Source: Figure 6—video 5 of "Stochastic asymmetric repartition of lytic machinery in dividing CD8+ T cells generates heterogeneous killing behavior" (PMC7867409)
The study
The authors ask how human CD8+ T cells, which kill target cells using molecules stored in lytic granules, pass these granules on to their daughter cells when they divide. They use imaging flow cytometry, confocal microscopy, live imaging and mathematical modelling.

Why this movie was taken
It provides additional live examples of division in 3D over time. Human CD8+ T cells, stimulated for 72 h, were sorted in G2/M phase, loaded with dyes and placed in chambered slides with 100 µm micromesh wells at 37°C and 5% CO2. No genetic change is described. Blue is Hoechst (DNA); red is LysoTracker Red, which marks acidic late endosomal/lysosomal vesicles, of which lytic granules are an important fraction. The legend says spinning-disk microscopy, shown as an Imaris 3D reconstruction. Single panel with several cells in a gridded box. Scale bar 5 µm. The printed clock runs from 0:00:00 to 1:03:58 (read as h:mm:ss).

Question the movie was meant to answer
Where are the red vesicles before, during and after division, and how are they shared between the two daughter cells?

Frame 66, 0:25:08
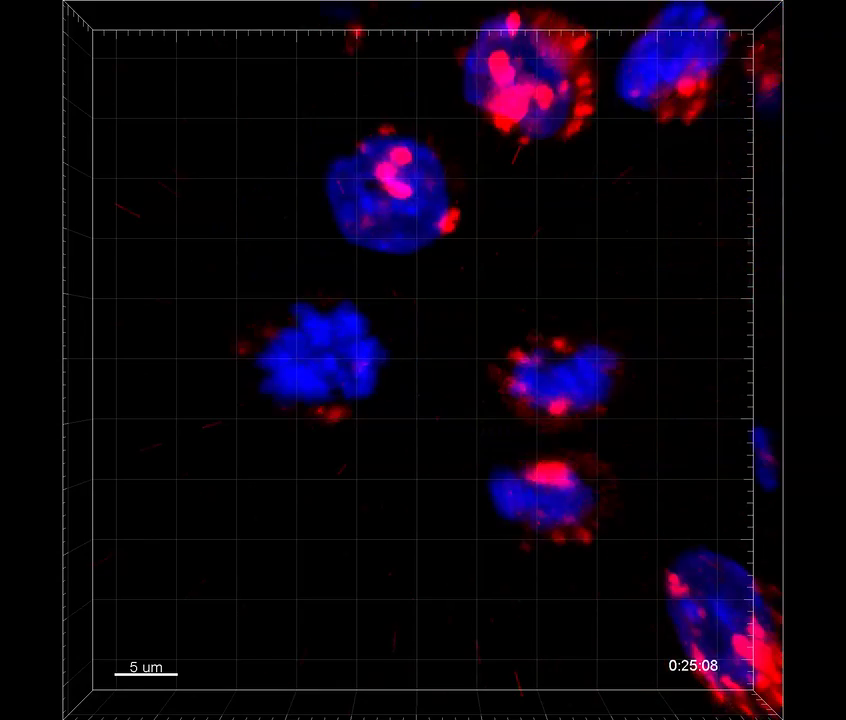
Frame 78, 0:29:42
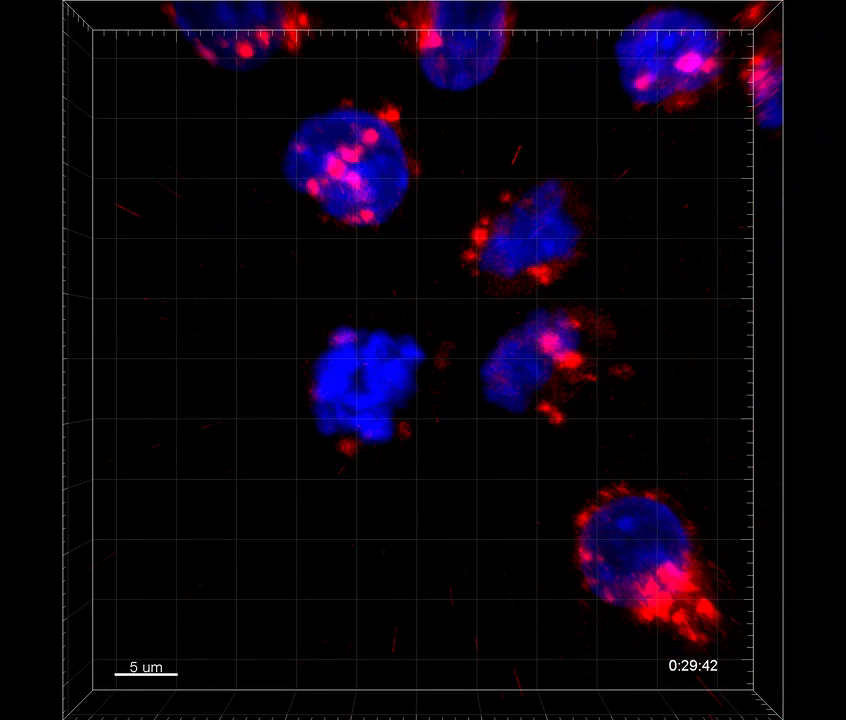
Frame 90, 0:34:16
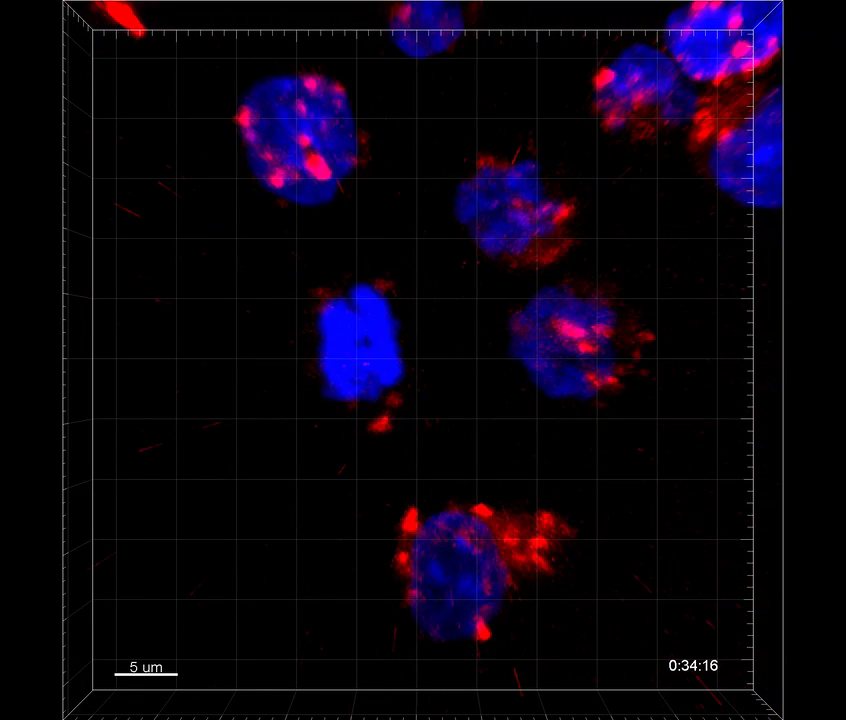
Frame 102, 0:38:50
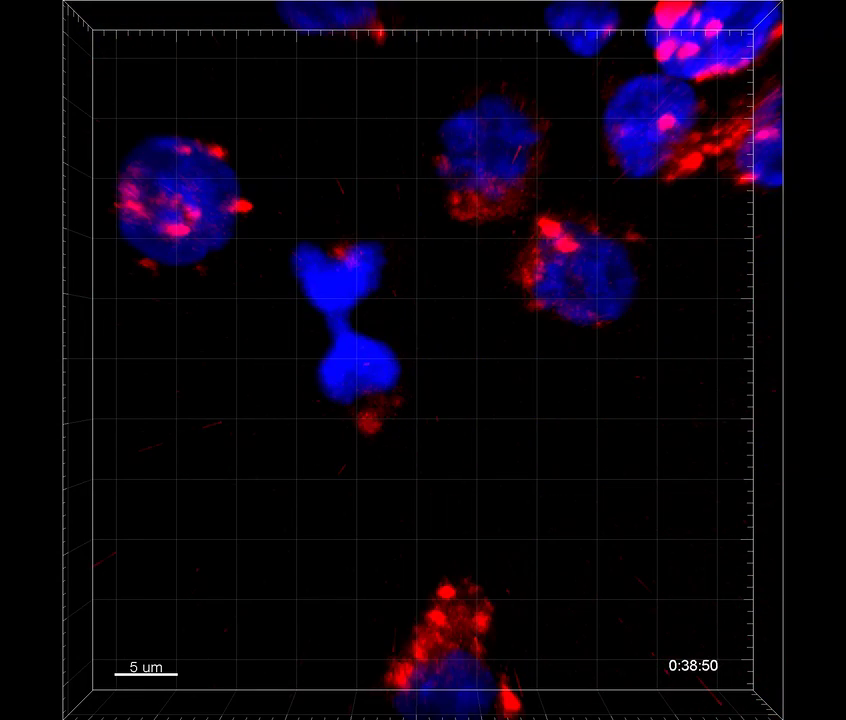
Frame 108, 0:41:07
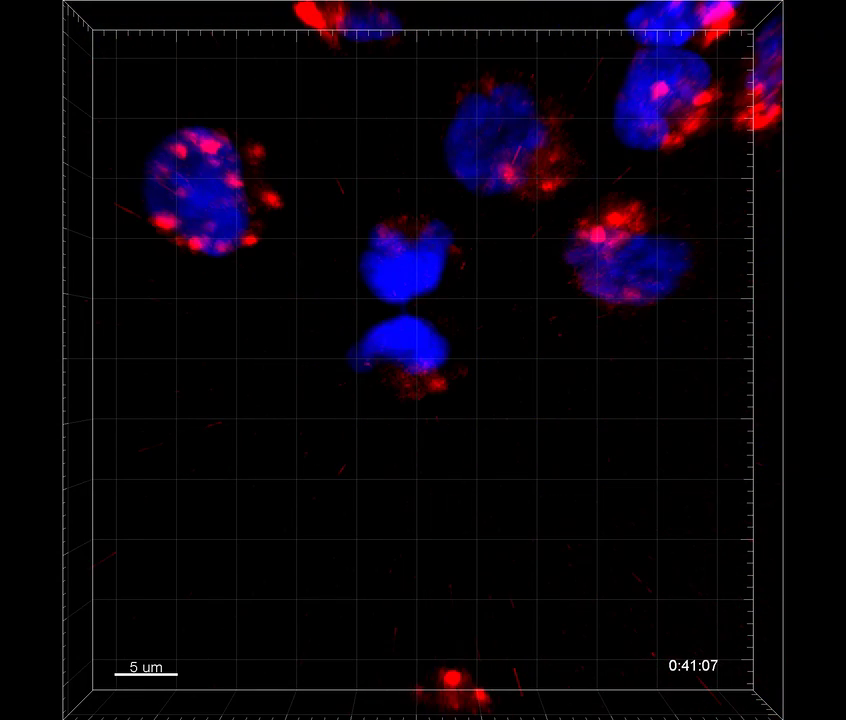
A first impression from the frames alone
Chromatin of the delayed cell appears to split along the long axis of its plate, after an X-like shape. Seen: at 0:31:59 the chromatin is four-lobed, roughly X or H shaped. At 0:34:16 it is a rectangle longer than wide, with a notch at one end and a small central hole, and faint LysoTracker vesicles already sit at its two short ends. At 0:36:33 it is irregular with a side arm, and at 0:38:50 it is a dumbbell whose halves separate along that same long axis, joined by a thick strand. Known: a metaphase plate seen edge-on should separate across its long axis, not along it. Inference: either the cell or spindle rolled about 90 degrees within two sampling intervals, or this was an abnormal exit (transient multipolar arrangement resolving to two poles, or poorly resolved chromatin pulled or pinched apart). The notes treat it mainly as a tilted ring. The vesicles at both short ends before the split argue that the poles were already there, making simple rolling less comfortable.

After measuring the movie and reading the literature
Odd-looking split is probably ordinary anaphase
In one dividing T cell the DNA seems to split along the wrong axis; the likeliest reading is that its two DNA sets were already moving apart, as in 1 of 5 comparison divisions, but a real DNA bridge cannot be ruled out.

What cannot be tested comes first: without the z-stack or a spindle label, neither plate normal nor poles can be measured, so the explanation is inference from one cell.

The reader described the images correctly. The delayed central cell goes from a ring to an H with a hole, a rectangle, an irregular mass and a dumbbell, in five distinct images 2 min 17 s apart. From 34:16 the long axis is the separation axis within about 15 degrees (91, 105, 103, 90 degrees), and this holds at every threshold.

The puzzle comes from calling the rectangle a plate. In Fig 6 video 1 an edge-on plate has aspect ratio 2.9; the rectangle has 1.4. Video 1 shows two bars linked by trailing arms forming a holed rectangle, first longer along the plate, then along the separation axis (1.28 to 1.62), often in one piece as the furrow closes. It lasts about 8 min, against about 9 min here. The source prints that shape in Fig 6A. Hoechst brightness here also climbs as it does in the neighbour's anaphase, and not when this cell tilted at 25:08. Vesicle groups stay at both ends from 34:16 to 38:50.

Evidence against: only 1 of 5 other live divisions shows the long holed rectangle; four open a gap. In this cell no threshold shows a gap until 38:50, while the same sweep finds the neighbour's at once. Video 1's middle is hollow and its links lateral; here the strand is central. Projection of tilted discs can hide a gap, but one tilted disc fits as well. I lower ordinary anaphase to about 60%.

A real bulk bridge is the main rival (24%). SiR-Hoechst with light does this in adherent lines; here the cause is untested, and the strand is gone or a hairline one image later. A plate that turned 90 degrees gets 12%: cells do roll (video 4's plate turned edge-on in 3.6 min; this pair later turned 32 degrees per interval), but the axis held steady. A multipolar exit gets 4%.

The paper uses this cell as its example of even sharing; no passage found discusses its chromatin. Nothing new is established, and interest is low.

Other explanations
A. Bulk chromatin bridge, cause untested; Hoechst plus light is one candidate (about 24%). For: one solid piece at all thresholds until 36:33 and a central strand at 38:50; 0 of 5 other divisions look so solid; at least 27 min in metaphase; higher displayed mitotic Hoechst than the neighbour (about 175 against 127-148); SiR-Hoechst does this elsewhere. Against: strand gone or a hairline by 41:07; the halves lengthen at about 1.0 then 1.6 um/min; tilt predicts some loss of gap; SiR-DNA bridges did not prolong mitosis.
B. Tilted plate or left-right early-anaphase bars, then an in-plane turn of about 90 deg in 4.6 min (about 12%). For: single-disc silhouette fits; the H resembles video 1 frames 262-265, whose bars lie perpendicular to separation; cells tumble: this pair turns about 32 deg per interval at 41:07-45:41, and video 4's plate goes from AR 1.33 to 2.45 in 3.6 min. Against: outline axis and vesicle groups hold from 34:16 to 38:50, though the vesicle test is weak (best rotations flip by about 180 deg, correlation at zero rotation only 0.43-0.58).
C. Transient multipolar spindle (about 4%). For: four lobes, side arm. Against: two masses, two final vesicle groups; three to five red spots at 29:42-31:59 do not mark poles.
D. Display artefact alone: does not explain it; axis and elongation survive all thresholds.

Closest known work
Nearest: PMC7867409 (source, passages and figures opened): Fig 6A/video 1 has the holed, side-linked anaphase rectangle; differs in being a single slice, hollow, with lateral links. Nearest for rival A: PMC10509460 (passages opened): SiR-DNA plus light gives severe bridges joining all chromatids, slow pole separation, normal mitotic duration; different dye and adherent lines. PMC4718638 (passages opened): bridges usually persist to telophase or early G1, unlike here. PMC10620154 (passages opened): strong light prolongs mitosis; bears only on the long metaphase. Left as new: nothing established; at most one T cell with a possible, quickly resolved bridge.

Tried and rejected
Silhouette model: degenerate between one tilted plate and two discs. Vesicle angular correlation: ambiguous by 180 deg. Threshold sweep to find a hidden gap: none up to 36:33, against my reading; the same sweep finds the neighbour's gap at 18:16 at all levels 40-130. Blurring video 1 keeps AR and axis, but frames 286 and 295 stay two pieces (286 merges only at the largest blur) and its hole was not scored. Neighbour waist at 20:33-22:51 lost one daughter, not used. Video 1 frames 312-329 not used: a daughter left the mask or focus. Searches for spindle rolling in lymphocytes found nothing close.

